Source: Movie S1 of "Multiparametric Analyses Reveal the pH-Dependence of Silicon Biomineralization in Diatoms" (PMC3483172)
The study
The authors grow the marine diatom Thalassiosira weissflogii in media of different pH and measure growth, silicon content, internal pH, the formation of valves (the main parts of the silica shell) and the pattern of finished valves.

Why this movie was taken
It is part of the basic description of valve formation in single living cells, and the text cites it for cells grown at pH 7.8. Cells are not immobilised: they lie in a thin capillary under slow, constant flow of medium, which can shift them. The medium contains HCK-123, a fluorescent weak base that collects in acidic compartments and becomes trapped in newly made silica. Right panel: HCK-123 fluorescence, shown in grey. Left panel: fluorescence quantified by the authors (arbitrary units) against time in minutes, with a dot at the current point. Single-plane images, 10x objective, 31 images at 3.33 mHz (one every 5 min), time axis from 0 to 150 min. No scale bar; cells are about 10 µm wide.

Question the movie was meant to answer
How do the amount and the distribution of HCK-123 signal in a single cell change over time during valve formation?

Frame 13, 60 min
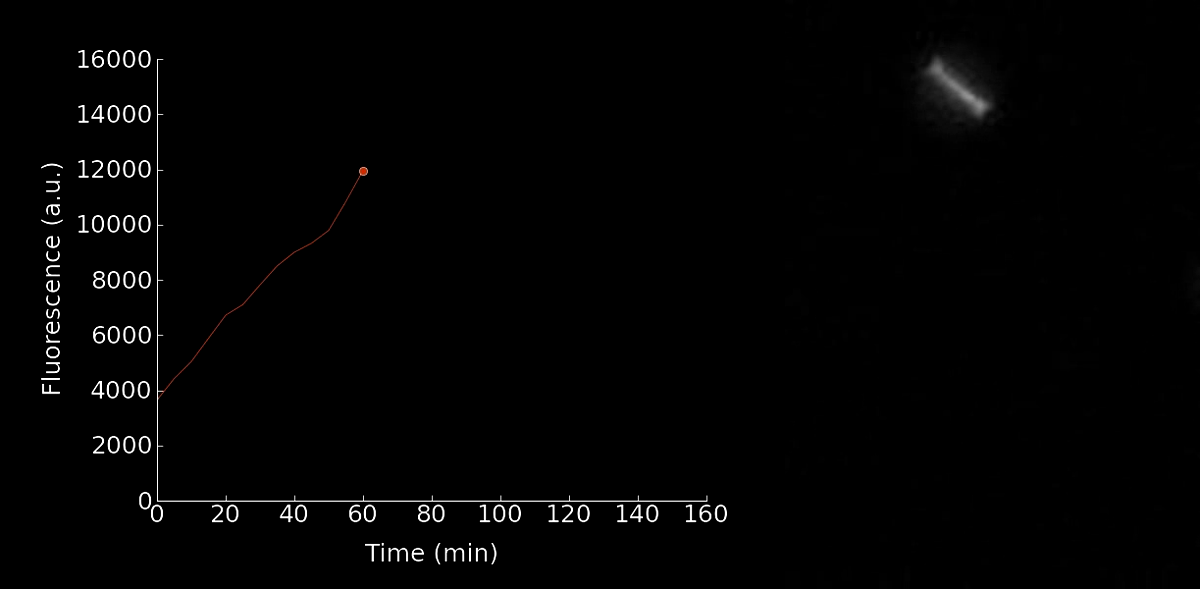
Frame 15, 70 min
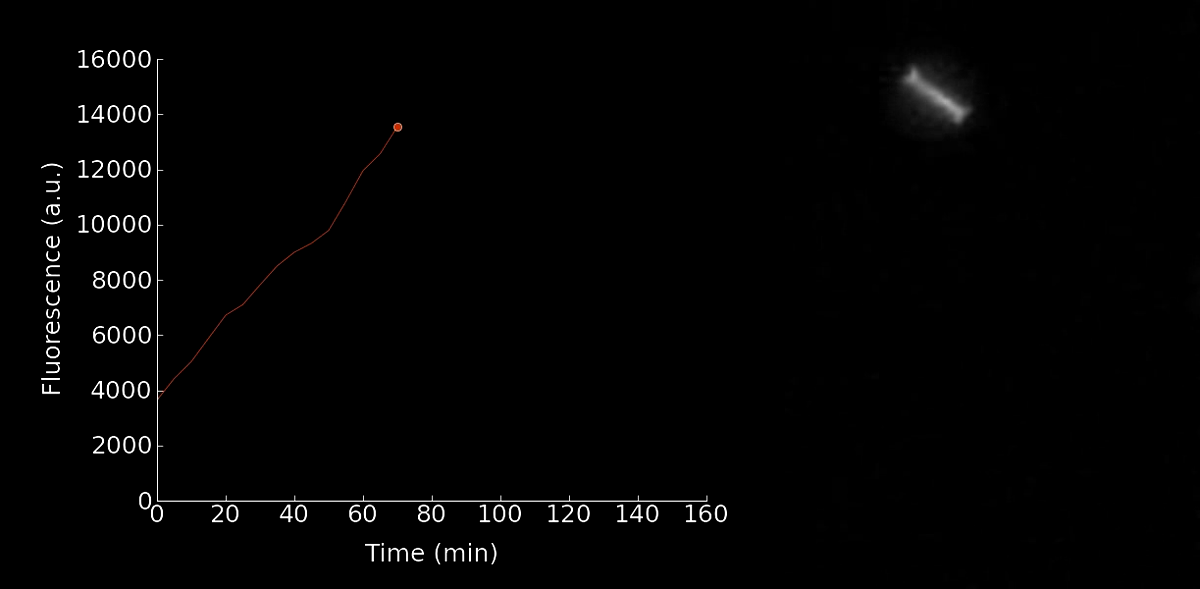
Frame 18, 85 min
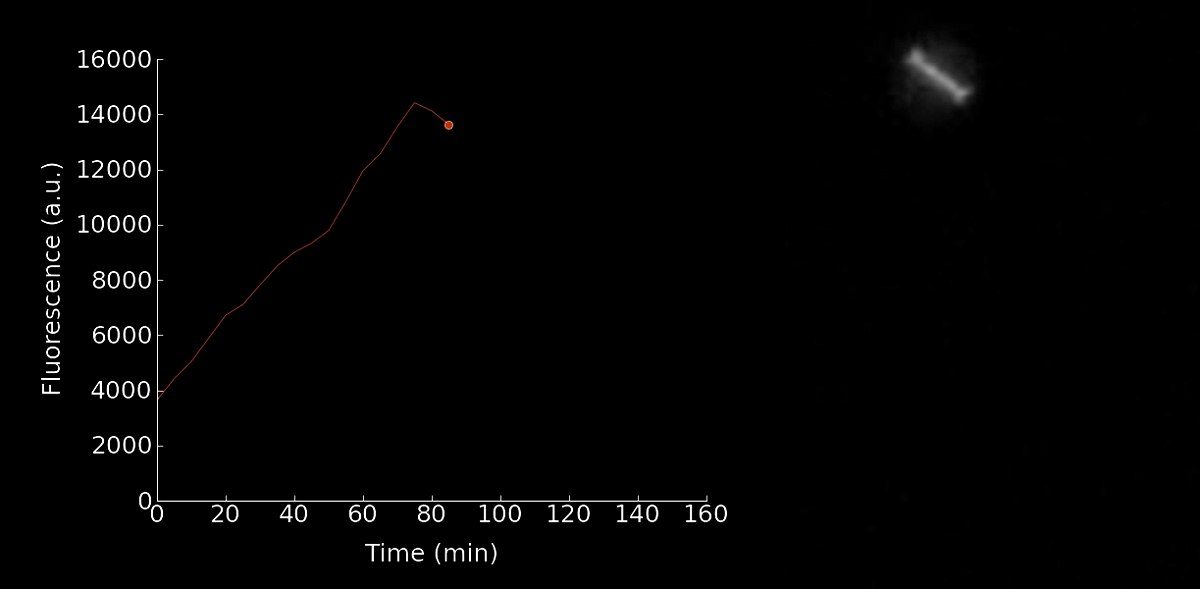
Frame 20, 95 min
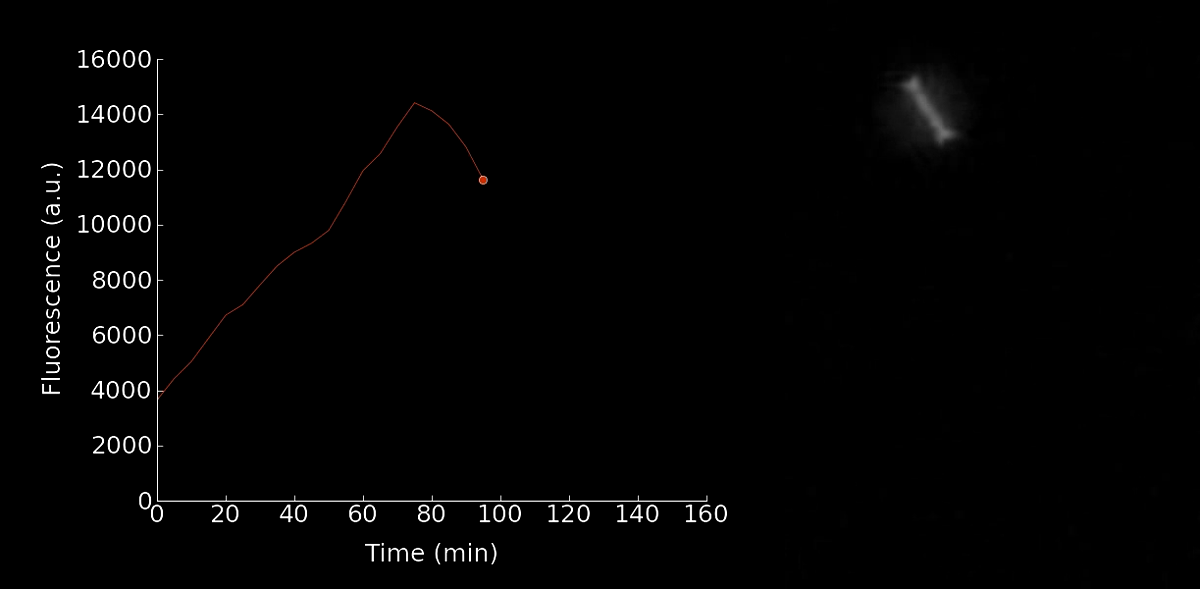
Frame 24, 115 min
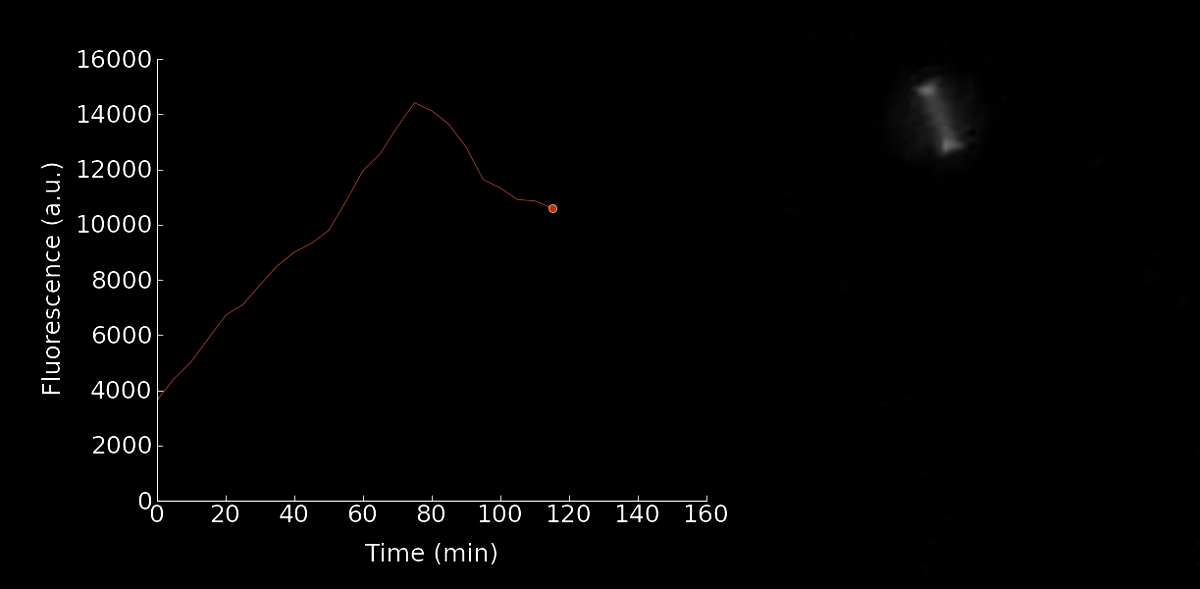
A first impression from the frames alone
The new valves lose dye with an accelerating, then abruptly ending, time course instead of a simple leak. Frames: signal peaks near 14,400 at 75 min, then successive 5-min losses are about 300, 500, 800 and 1,200, after which the loss falls to about 250 per step and levels near 10,600. Established: passive leak from one compartment, or photobleaching, should be fastest at first and then decay. Inference: an accelerating loss that stops sharply suggests a triggered process. Candidates are vesicle neutralisation crossing the dye's protonation range, a membrane opening that spreads, or two sister vesicles releasing slightly out of step. About a third of the gained signal disappears, so the peak would overstate silica-bound dye. A fall in dye brightness with pH, without dye leaving, fits equally well.

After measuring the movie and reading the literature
New diatom valves lose dye late, not steadily
In one filmed diatom the signal of the new shell valves stayed nearly level for about ten minutes after its peak and then lost most of what it was going to lose within ten minutes, unlike a steady leak, but a second cell lost its signal less and more slowly.

When a diatom divides, each daughter builds a silica valve inside an acidic membrane sac and then exports it. HCK-123 gathers in the sac; some is locked into silica, some stays loose. The first reader saw the signal, once past its maximum, fall slowly, then faster, then stop.

What cannot be tested comes first: no membrane marker or vesicle pH sensor was used, and the sister valves are not resolved until they part. The cause is inferred.

The observation holds in this one cell. The trace peaks at 14,401, loses 283, 496, 822 and 1172 in successive 5-min steps, then 282 and 430, and bottoms at 10,595. Summed pixels agree. An exponential misses by three times the sigmoid's error. In the valve band, signal keeps 97% of its peak value to 85 min, and two thirds of the loss falls between 85 and 95 min; the shape survives seven choices of band width. It is better described as a shoulder and a fast fall than as steady acceleration.

The generality is weak. In Movie S2 the one cell followed through its maximum also declines later than an exponential predicts, but by only 17% and over about 30 min. The paper's example in Figure 4A looks similar by eye, yet its eight points do not favour a sigmoid. So the fast fall counts as one of two filmed cells.

Other measurements also speak against certainty. The largest losses coincide with the fastest turning of the cell (r=-0.65 during the decline), although turns during the rise came with gains, and in S2 the in-plane angle hardly changes. In Movie S1 the valves part visibly only about 55 min after the fall, in S2 about 15 min after it begins.

The best reading is escape of loose dye as the sac opens or neutralises around exocytosis. Dimming of the dye with pH, which the reader thought equally good, is contradicted in solution by Figure S5. Tapering uptake with a leak fits Movie S1 less well but suits S2. Shrinkage of the sac remains open.

Most is known. The authors report the decrease in about 75% of cells and attribute it to release of non-incorporated dye. In Thalassiosira pseudonana a PDMPO drop within about 10 min accompanies exocytosis, with the same two explanations (PMC5525289). What remains is a single clear example with a pH-insensitive dye. The single-cell traces behind Figure 4, aligned on their steepest fall, would settle it.

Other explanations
1. Tapering uptake plus first-order leak (about 15%): gives a rounded peak. Best rms about 205 with leak onset at 75-80 min; 172 with an abrupt onset at 84 min, against 111 for a descriptive sigmoid. S2's slow decline suits this rival better than Movie S1 does.
2. SDV shrinkage (about 10%), offered by the authors; not testable here.
3. Rotation, tilt or focus (about 10%): in Movie S1 the two largest losses coincide with the two of the largest turns (12 and 7 degrees, 85-95 min); across 75-120 min step change and turn correlate at r=-0.65. Against: the four turns of 4-7 degrees during the rise came with gains of 6-16%, and over the whole movie r=-0.20. In S2 the in-plane angle is nearly fixed (25-29 degrees) during the fall, though out-of-plane tilt is not measured. The S2 total changes about 5-13% when one valve turns face-on. FWHM grows only 16 to 17 px by 95 min.
4. Two sister vesicles out of step: not resolved.
5. Dye dimming with pH: contradicted in solution (Fig S5); inside silica untested.
6. Bleaching: at most about 8 s of green light in 8-10 h, and the signal later rises; unlikely.

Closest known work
PMC5525289 (opened) is nearest: T. pseudonana, Sin1-GFP with PDMPO, averages of four cells; sudden PDMPO drop in about 10 min at exocytosis, explained by pH change or escape of unentrapped dye. Same kind of event and explanation. Different: species and dye, and PDMPO dims with rising pH while HCK-123 does not in buffer.
PMC9886994 (opened): distal SDV and plasma membranes break up at exocytosis; passages read do not follow dye loss.
PMC3483172 (source, opened): reports the decrease and its interpretation.
What is left as new: the late, fast shape in one T. weissflogii cell with a pH-insensitive dye.

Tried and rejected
Exponential leak from the peak (rejected for Movie S1 and, from its maximum, S2; not for Fig 4A). Display scaling, saturation and position shift as causes in Movie S1. Choice of strip width. Bystander cell as S2 reference: too noisy; replaced by the DIC background, which correlates 0.96 with fluorescence background. My first wording, a ten-minute step as a general rule repeated in S2 and Fig 4A: withdrawn after a check. Sister valves cannot be measured separately before parting.

